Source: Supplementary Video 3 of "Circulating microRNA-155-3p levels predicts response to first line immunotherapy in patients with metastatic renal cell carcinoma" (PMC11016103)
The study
The authors measure microRNAs carried by extracellular vesicles (EVs) in blood plasma from people with metastatic renal cell carcinoma, taken before first-line immune checkpoint-based therapy, and from healthy volunteers, and ask whether the levels relate to treatment response.

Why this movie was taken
It is part of the characterization of the EV preparations. EVs were eluted from a membrane affinity column loaded with 4 ml of plasma, diluted 1:1000 in filtered PBS and recorded on a NanoSight LM10 (488 nm laser/filter, 25 °C, flow rate 50 μL/min). It is one of eight representative videos of about 10 s each; A-D are patient samples and E-H healthy controls, so the third should be a patient sample (inferred from file order; no label in the frames). Single greyscale panel; no cells and no marker or genotype are described. Bright spots and ringed spots are light from particles in suspension. No scale bar or clock is visible.

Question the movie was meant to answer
What particles are present in the EV preparation, and how do they move, so that their size, density and purity can be assessed?

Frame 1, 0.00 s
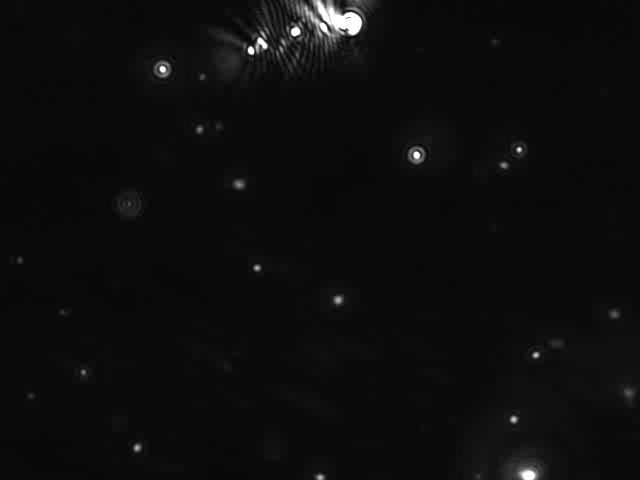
Extracellular vesicles from a patient's plasma (patient inferred from file order) are probably the main particles suspended here, now outside the body in dilute saline. In blood, such vesicles are shed by platelets, blood cells, endothelium and, in cancer, tumour cells; they bud from the plasma membrane or are released from multivesicular endosomes, and their lipid bilayer shields microRNAs from plasma RNases. An affinity membrane captures them by surface properties rather than cell of origin, so lipoproteins and protein aggregates can come along. Water molecules buffet each particle, and smaller ones diffuse faster; tracking that motion, on top of the imposed flow, will give their size.

At this moment the suspension is sparse and mixed: some two to three dozen well-separated particles scatter light at very different strengths. Because scattering rises roughly with the sixth power of diameter for small particles, the few brilliant ones, such as that at the lower edge, are probably larger vesicles or aggregates, while many faint ones may be small vesicles. Rings mainly reflect depth out of focus, so they are not vesicle membranes. The fringed cluster at the upper edge could be clumped or wall-bound material. Scatter alone cannot separate vesicles from lipoproteins, nor reveal microRNA cargo, and one frame shows no motion.

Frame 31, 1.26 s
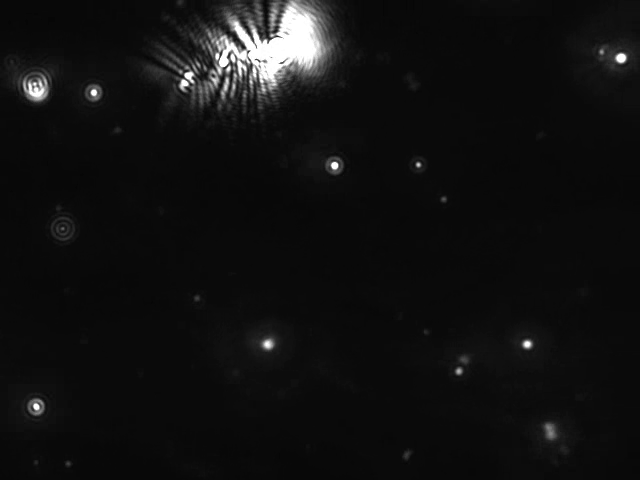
The suspended particles are being carried together by the imposed flow, all drifting left and slightly downward, while Brownian motion adds smaller, individual differences. Neighbours give this away: a ringed particle and the fainter one beside it swap left-right order, probably through diffusion and slightly different flow at different depths. Subtracting the shared drift is what allows size to be estimated.

The fringed cluster drifts at much the same pace, so it is not wall-bound as I had allowed. Its spots largely keep their spacing, which suggests one large aggregate, perhaps coalesced vesicles, protein or column debris; its glare would hide small vesicles nearby.

Several particles flicker while holding their course. The bright one near mid-field dims within 0.1 s, flares again at 0.21–0.33 s, stays faint until about 0.75 s, flashes weakly and is bright once more from 1.17 s. A lobed one at lower right brightens and dims over and over from 0.25 s. Such repeated reversals fit tumbling of non-spherical particles or small clumps better than a single passage through the light sheet. Other particles fade out or leave, so changing counts reflect transit, not vesicle loss.

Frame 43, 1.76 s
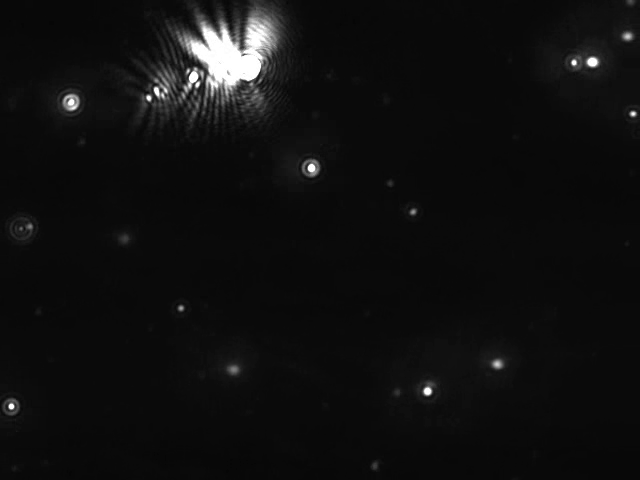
The flow keeps carrying the suspended particles left, and their individual Brownian steps now show through more clearly. A faint particle at lower right drops about three times as far as a brighter neighbour while moving left by a similar amount; smaller size would do this, but over so few steps chance diffusion would too. At upper right, two close particles vary in spacing and swing around each other, so they are probably separate rather than a bound pair.

The bright mid-field particle blinks repeatedly, dimming and recovering within about a tenth of a second while holding its course. Such reversals favour tumbling of a non-spherical particle or small clump over transit through the light sheet. Small vesicles should rotate within milliseconds, so this one is probably several hundred nanometres or more.

The fringed cluster travels as a unit and turns slightly, supporting one large aggregate. New particles enter upstream; a faint one emerges mid-field, probably from another depth.

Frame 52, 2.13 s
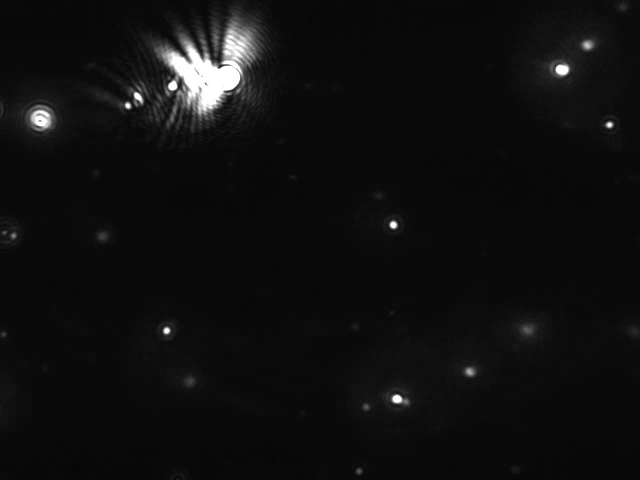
Brownian motion is spreading the suspended particles around their shared drift. Two near neighbours in the lower left part ways: the faint one travels about three times as far left, while the brighter one drops about twice as far. Diffusion probably explains most of this, with depth-dependent flow adding to it.

At upper right, the close pair converges until its light merges into one slightly elongated spot. Because their spacing fluctuated first, the particles may simply be overlapping in projection at different depths; merging alone cannot show aggregation or membrane fusion. At lower right, a bright particle's faint companion swings from above to beside and slightly below it, consistent with either a turning doublet or a passing neighbour.

The mid-field particle dims by 1.92 s, flashes at 1.97 and 2.05 s and ends faint, holding its course throughout. Such irregular switching still fits a tumbling clump, although narrow scattering lobes could make it flash faster than it turns, so the size guessed from its blinking is loose. The large aggregate's spots keep their spacing as its glare pattern shifts, as expected if it is slowly turning.

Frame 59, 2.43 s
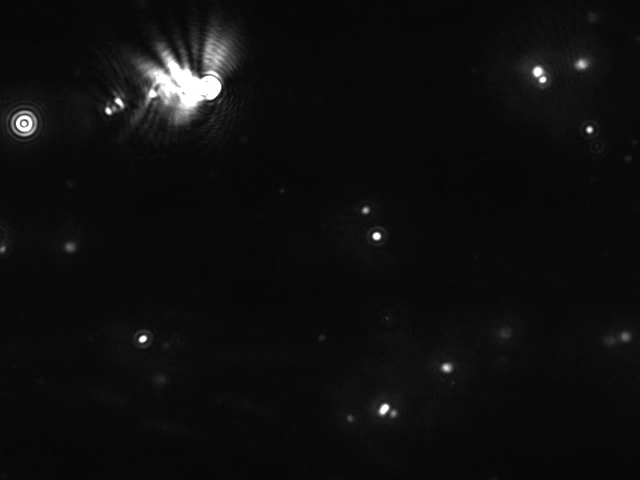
The close pair at upper right separates again, so its earlier merging was probably overlap in projection rather than membrane fusion. By 2.22 s two spots are distinct and then swing around each other; a loosely tethered or turning doublet remains possible.

Brownian steps again scatter particles around the flow. The large aggregate moves left and down with its satellite spots almost fixed in spacing, as one heavy body should. A faint particle below it travels nearly twice as far left, through chance diffusion, smaller size or faster flow, and at lower left and lower right two particles rise slightly against the general descent.

A faint smudge near mid-field sharpens beside a brighter neighbour, probably diffusing into the focal layer. The blinking particle flashes at 2.18 s and again at 2.30–2.38 s, fading each time. Repeated reversals again fit a tumbling irregular particle better than a single exit from the light sheet.

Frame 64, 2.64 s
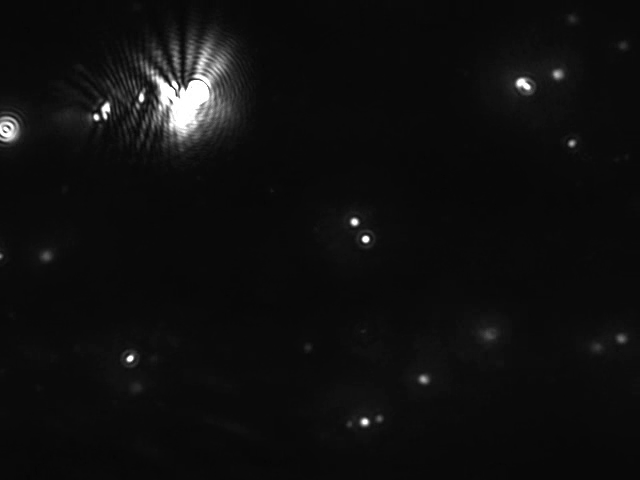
The close particles at upper right stay together: they swing around each other, their light overlaps again, and they travel left by almost the same amount while a neighbour goes about half as far again. They could be a loosely bound doublet, but two free particles taking steps like those seen here would still be this close after a second about half the time. Neither reading is favoured yet, and neither implies membrane fusion.

Elsewhere, Brownian steps loosen other pairings. At lower right, the bright particle's companion moves from slightly below to above it as their gap widens by about half, favouring a passing neighbour over a rigid doublet. The faint particle on its other side makes almost no headway with the flow, so the bright one closes on it; chance diffusion probably explains this, perhaps with slower flow at its depth.

The large aggregate moves left as one body. Its satellites descend slightly more than its brightest spot and its glare swings downward, as expected if it is turning.

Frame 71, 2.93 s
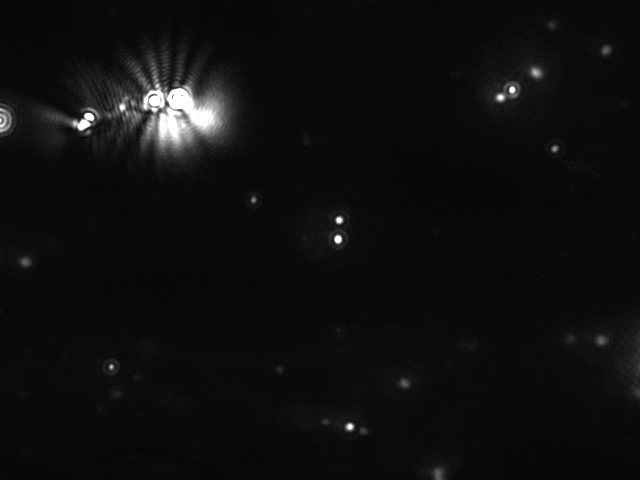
The aggregate is probably turning: its merged glare resolves into two ringed spots, with a lobe on the far side, while the whole body drifts left and down. Its spots descend by similar amounts, and the twin satellite rotates slightly, so the parts still travel together. Better focus could also sharpen them. The ringed particle ahead rises instead, so it is independent.

Brownian motion loosens the close pair at upper right: it swings around and its gap widens by about half, as separate particles would, though a flexible tether is not excluded. At mid-field, the lower neighbour travels nearly twice as far left as the upper. At lower right, the faint particle that had barely advanced now outruns its bright neighbour, so chance diffusion explains its earlier lag better than steadily slower flow.

The blinking particle, which the flow has carried from mid-field to below the aggregate, is almost invisible at 2.76–2.85 s and brightens by 2.93 s on an unbroken course, so tumbling explains this better than a new arrival. A broad glow enters at the right edge from about 2.85 s, probably another large scatterer.

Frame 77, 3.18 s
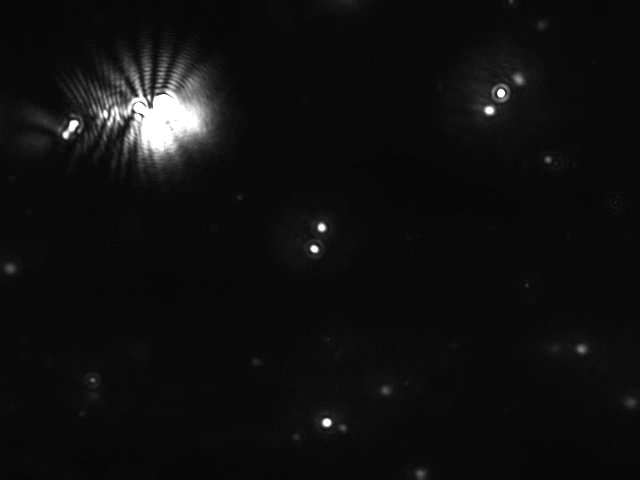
Brownian motion now argues more strongly that the close pair at upper right is two separate particles: their light overlaps around 3.01–3.05 s, then they part to nearly one and a half times their starting gap. A flexible tether could still allow this, but a rigid doublet could not. At mid-field, two neighbours swing to a slant and partly back, again as expected of independent jitter. At lower right, a faint particle moves farther left and drops while its bright neighbour rises slightly, as unequal random steps allow.

The aggregate's twin satellite and ringed spot travel left and down by almost equal amounts, so they still behave as one body. The twin's spots stretch apart slightly and the glare swings beneath, consistent with turning.

The glow at the right edge fades by about 3.01 s, leaving only a modest particle there, so my suggestion of another large scatterer entering is not supported. An upper-right particle also vanishes after 3.10 s, probably by leaving the light sheet or changing orientation.

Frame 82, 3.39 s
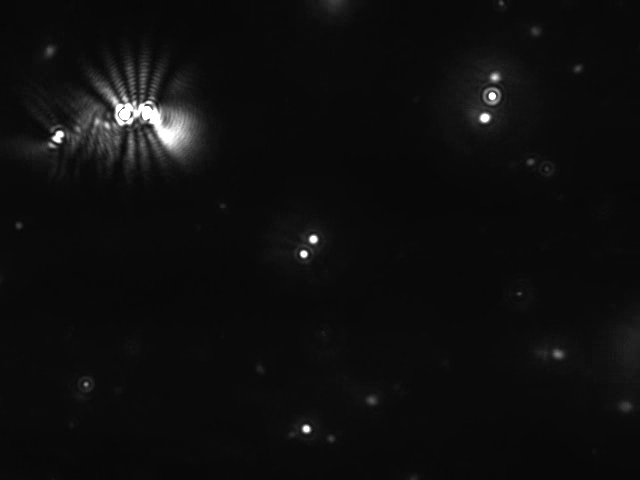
The aggregate is probably still turning: its glare contracts sharply between 3.31 and 3.35 s, exposing the two ringed spots and far-side lobe again. The ringed spot and twin satellite have drifted left by nearly equal amounts, so the body has not visibly come apart; changing focus could contribute.

Brownian motion dominates among the smaller particles. One faint particle below mid-field moves slightly right against the flow, showing that random steps can exceed the drift over 0.2 s. Beside the upper-right pair, a faint neighbour travels nearly three times as far left as the ringed particle, while the pair's gap widens by about a third and then recovers, leaving a loose tether possible. At the bottom, the bright particle outruns its faint companion and nears another, so closeness here is probably chance rather than binding.

Two particles brighten near the left side, probably as they enter focus or change orientation. A broad glow reappears at the right edge by 3.39 s, reopening the possibility of a large, out-of-focus scatterer nearby.

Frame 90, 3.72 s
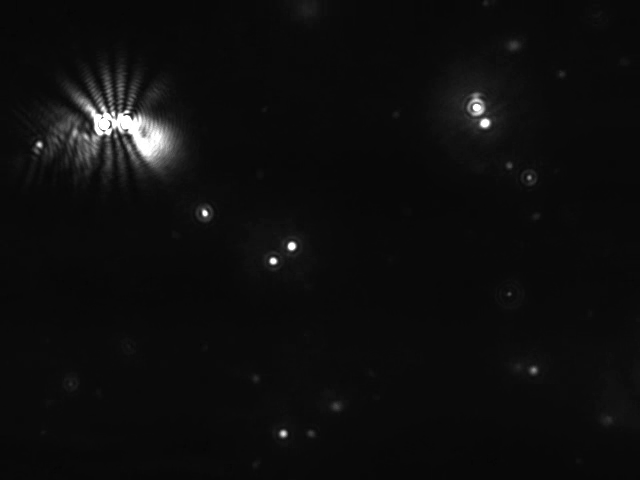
The blinking particle below the aggregate is probably still tumbling, with its irregular shape scattering more light in some orientations: it nearly vanishes at 3.51 s, peaks at 3.60 s, is almost gone in the next frame and is brilliant again at 3.68–3.72 s, while keeping its course. Reversals within about 0.04 s are too quick for drifting in and out of the light sheet to be likely, and a change in vesicle size or cargo is not needed to explain them.

The aggregate's twin spots and satellite move left and down by practically identical amounts, strengthening the case for one rigid body, while the satellite fades as expected from turning or defocus.

Brownian motion still reshuffles smaller particles. At upper right, the bright particle makes no headway while its ringed neighbour drifts left, so they exchange sides and draw closer; a loose tether remains possible. The mid-field neighbours separate by about a third.

The right-edge glow persists until 3.68 s, then collapses by 3.72 s without drifting inward. A large tumbling scatterer outside the view, or stray light, could explain it.

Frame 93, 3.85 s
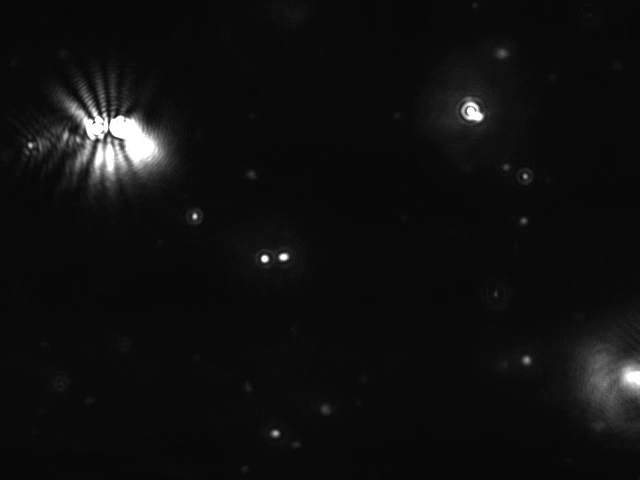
A large scatterer has now entered at the lower right edge, so the earlier intermittent glow there was probably light from this body rather than stray light. Its saturated core and broad halo appear between 3.77 and 3.85 s, too abruptly for shared drift alone, so it has probably turned toward a strongly scattering orientation. Like the first aggregate, it may be clumped vesicles, protein or column debris, which bears on preparation purity.

The blinking particle below the first aggregate dims sharply at 3.77 s, recovers at 3.81 s and dims again, another quick reversal that fits tumbling. The aggregate drifts left as its far-side glare saturates, and its satellite descends less than its twin spots, consistent with slight rotation.

Brownian motion swings the mid-field neighbours from a slant to nearly level, mainly because one drops. At upper right, the close pair converges until its light overlaps, which earlier separations suggest is projection rather than fusion. At the bottom, a faint particle travels about twice as far left as its bright neighbour.

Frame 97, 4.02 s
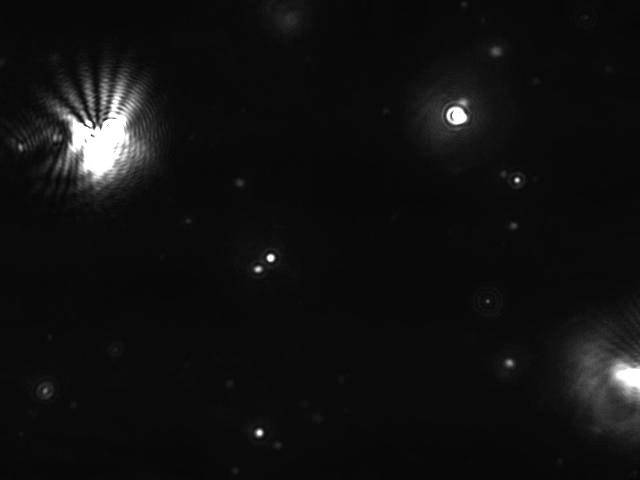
The first aggregate is probably still turning: its strongest glare swings from the far side to beneath the twin spots, mostly by 3.93 s, while the twin spots and satellite drift left by similar amounts. One rigid body changing orientation explains this better than material breaking away. The large scatterer at the right edge shrinks to a small core at 3.93 s, then brightens and extends farther inward, so it too probably tumbles as the flow carries it in.

Brownian motion swings the mid-field neighbours back to a slant: one drops while the other travels about twice as far left, with little change in their gap. At upper right, the faint neighbour that had closed in from above shows again over the overlapping pair, so three particles now crowd together in projection; overlap still cannot show binding or fusion.

The blinking particle below the first aggregate dims, recovers at 3.93 s and fades again, and one near the upper left edge flashes at 3.93–3.97 s. Both fit irregular particles tumbling, though changing depth is possible.

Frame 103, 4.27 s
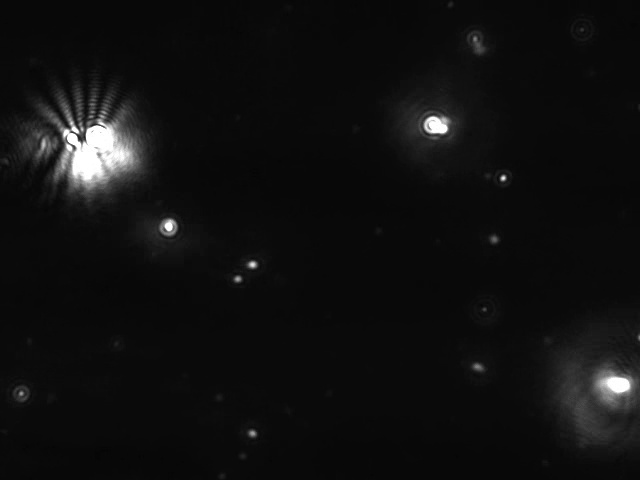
The blinking particle below the first aggregate keeps switching its scattering, probably because it is irregular and tumbling. It flashes at 4.06 s, is faint by 4.10 s, then climbs from 4.18 s to its brightest at 4.27 s while drifting steadily left and down. Changing depth may contribute, but these reversals show why brightness in one frame is a poor guide to particle size.

Brownian motion is strong at the bottom: a faint particle moves about five times as far left as its bright neighbour and passes beneath it, so the two are not bound. At the top, a newly emerged ringed particle barely advances as another drifts up to it, an approach that probably reflects chance. The mid-field neighbours' gap grows by about a quarter.

The upper-right crowd rearranges into side-by-side lobes that still overlap, with its third member lost in the glare, again as expected of projection rather than fusion. The first aggregate's glare shrinks, exposing its twin spots, still travelling together. The second large scatterer dims at 4.10 s, then drifts in with a compact, elongated core, supporting a tumbling clump.

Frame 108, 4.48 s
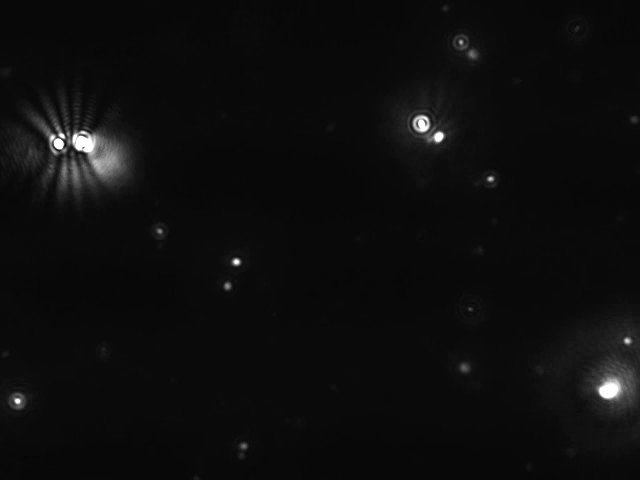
The upper-right crowd pulls apart into two distinct particles, making separate bodies overlapping in projection more likely than fusion or a tight bond. Their gap grows because the smaller spot drops steeply and barely moves left while its ringed neighbour follows the flow; with three bodies crowded here, which of the other two this spot is remains uncertain. The pair at the top also parts, so its earlier approach was probably chance. At the bottom, the bright particle now descends toward the faint one, which makes almost no headway, reversing their earlier relative motion as expected of Brownian steps.

The blinking particle below the first aggregate almost vanishes at 4.35 s, then partly recovers. The second large scatterer and the aggregate's glare dim in the same frame, but the rest of the field barely changes, so independent tumbling explains this better than a loss of laser light. The aggregate's twin spots drift left and down almost identically as their glare recedes, still consistent with one rigid body.

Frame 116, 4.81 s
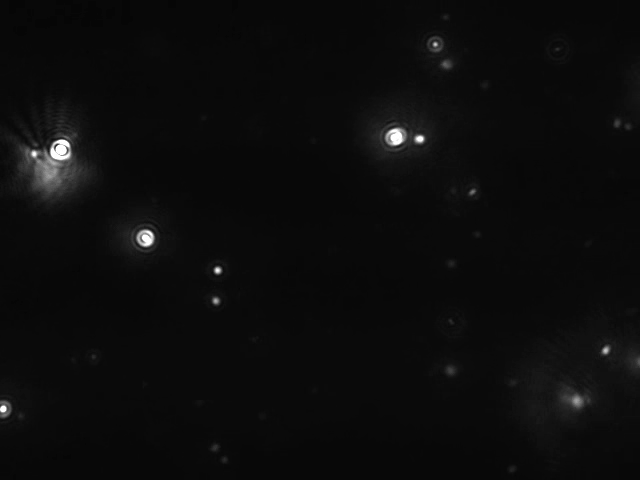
Two irregular bodies are probably tumbling independently, since their flicker is out of step. The large scatterer at lower right collapses at 4.52 s just as the blinking particle below the first aggregate brightens. The scatterer recovers by 4.69 s and fades again at 4.81 s, as that smaller particle rises from near invisibility at 4.60 s to a brilliant ringed spot. Movement through depth could contribute.

The first aggregate's leading twin spot dims steadily while its partner stays saturated, and its glare swings beneath the body. Their spacing hardly changes, favouring slow turning over break-up.

At upper right, the close pair swings from a slant to nearly level with only modest gap changes. A loose tether could do this, but free particles taking steps like these would often stay this close for three seconds, so none is needed. Elsewhere, Brownian motion separates neighbours: the mid-field gap widens by about a quarter, the topmost pair converges and then parts, and at the bottom the upper particle outruns its companion.

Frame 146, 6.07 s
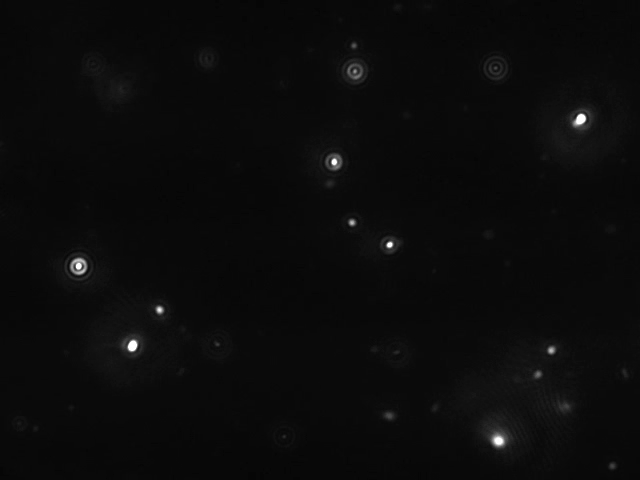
The flow carries the first aggregate out of view by 6.07 s, so its departure is transit, not vesicle loss. Its glare collapses by 5.23 s, then a lobe appears against the trailing spot as the leading one reaches the edge, consistent with continued turning, though break-up cannot be judged there.

Irregular particles keep tumbling. The blinking one switches between faint and brilliant almost frame by frame until 5.27 s, is then mostly faint apart from single-frame flashes at 5.56 and 5.77 s, and is brilliant again at 6.07 s, still on course. A new bright body enters at upper right around 5.23 s; it shows two lobes at 5.56 s, and its long axis lies nearly level at 5.65 s and oblique by 6.07 s, more direct evidence of an elongated particle or small clump rotating. The lower-right scatterer stays dim until it flares at 5.86 s.

The mid-field neighbours part by about half again as the lower one elongates, then saturates, so it is not the steady scatterer I assumed. At upper right, the companion fades by 5.86 s, leaving the tether question open; the spot now beneath the ringed particle is probably another.

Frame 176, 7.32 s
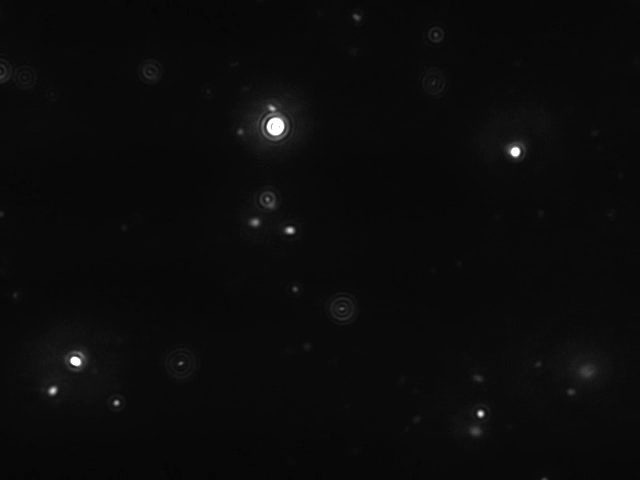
The elongated body at upper right is probably a bound, tumbling doublet or small clump: its long axis swings from upright to slanted at 6.32–6.44 s, it resolves into two touching lobes at 7.11 s, then looks like one spot again by 7.32 s. The lobes never part by much more than their own width, whereas unbound neighbours here wander several times farther, so chance overlap and break-up are both unlikely.

At lower left, the two bright particles carried over from mid-field approach to about half their starting gap by 6.69 s, then part as both drift left. Their encounter therefore shows no lasting binding, while their brightness reverses as the upper one becomes dominant. At mid-field, Brownian motion carries the lower neighbour of another pair beneath the upper, widening their gap by about a third.

The ringed particle near the top brightens to saturation between 6.49 and 6.90 s while dropping unusually fast, probably moving into stronger illumination or slowly reorienting. This weakens my opening assumption that brilliant particles are the larger ones. The lower-right scatterer fades by 6.69 s without reaching an edge, while another diffuse scatterer enters from the right, so visible counts still change through transit and orientation.

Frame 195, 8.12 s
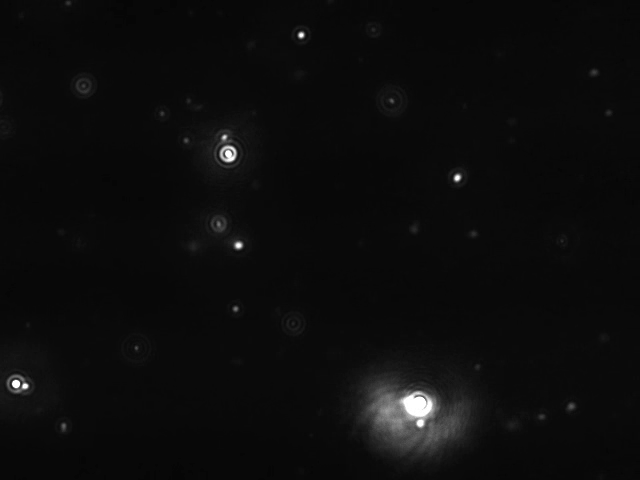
A large, strongly anisotropic body at lower right probably swings in and out of a strongly scattering orientation. The upper of two neighbours there flares at 7.74 s, becomes the most glaring scatterer at 7.95 s, dims by 7.99 s and glares again at 8.08–8.12 s, all while drifting on course. Such switching fits a plate-like fragment, fibre or clump better than a single spherical vesicle. It is not the scatterer that faded by 6.69 s, which lay farther downstream and closer to the lower edge. Its halo now hides nearby small vesicles, which could bias counts and purity estimates.

The elongated body at upper right again shows two lobes at 7.82–7.87 s, then one compact spot, strengthening the tumbling-doublet reading. Below the brilliant upper particle's glare, Brownian motion stirs a trio: another particle emerges at 7.45 s and converges with its neighbour until only one compact spot remains, an overlap that cannot establish binding. The brilliant particle's companion moves out by about half, then returns, arguing against rigid attachment. At lower left, a companion swings from above to beside its bright neighbour; doublet and chance passage both remain possible.

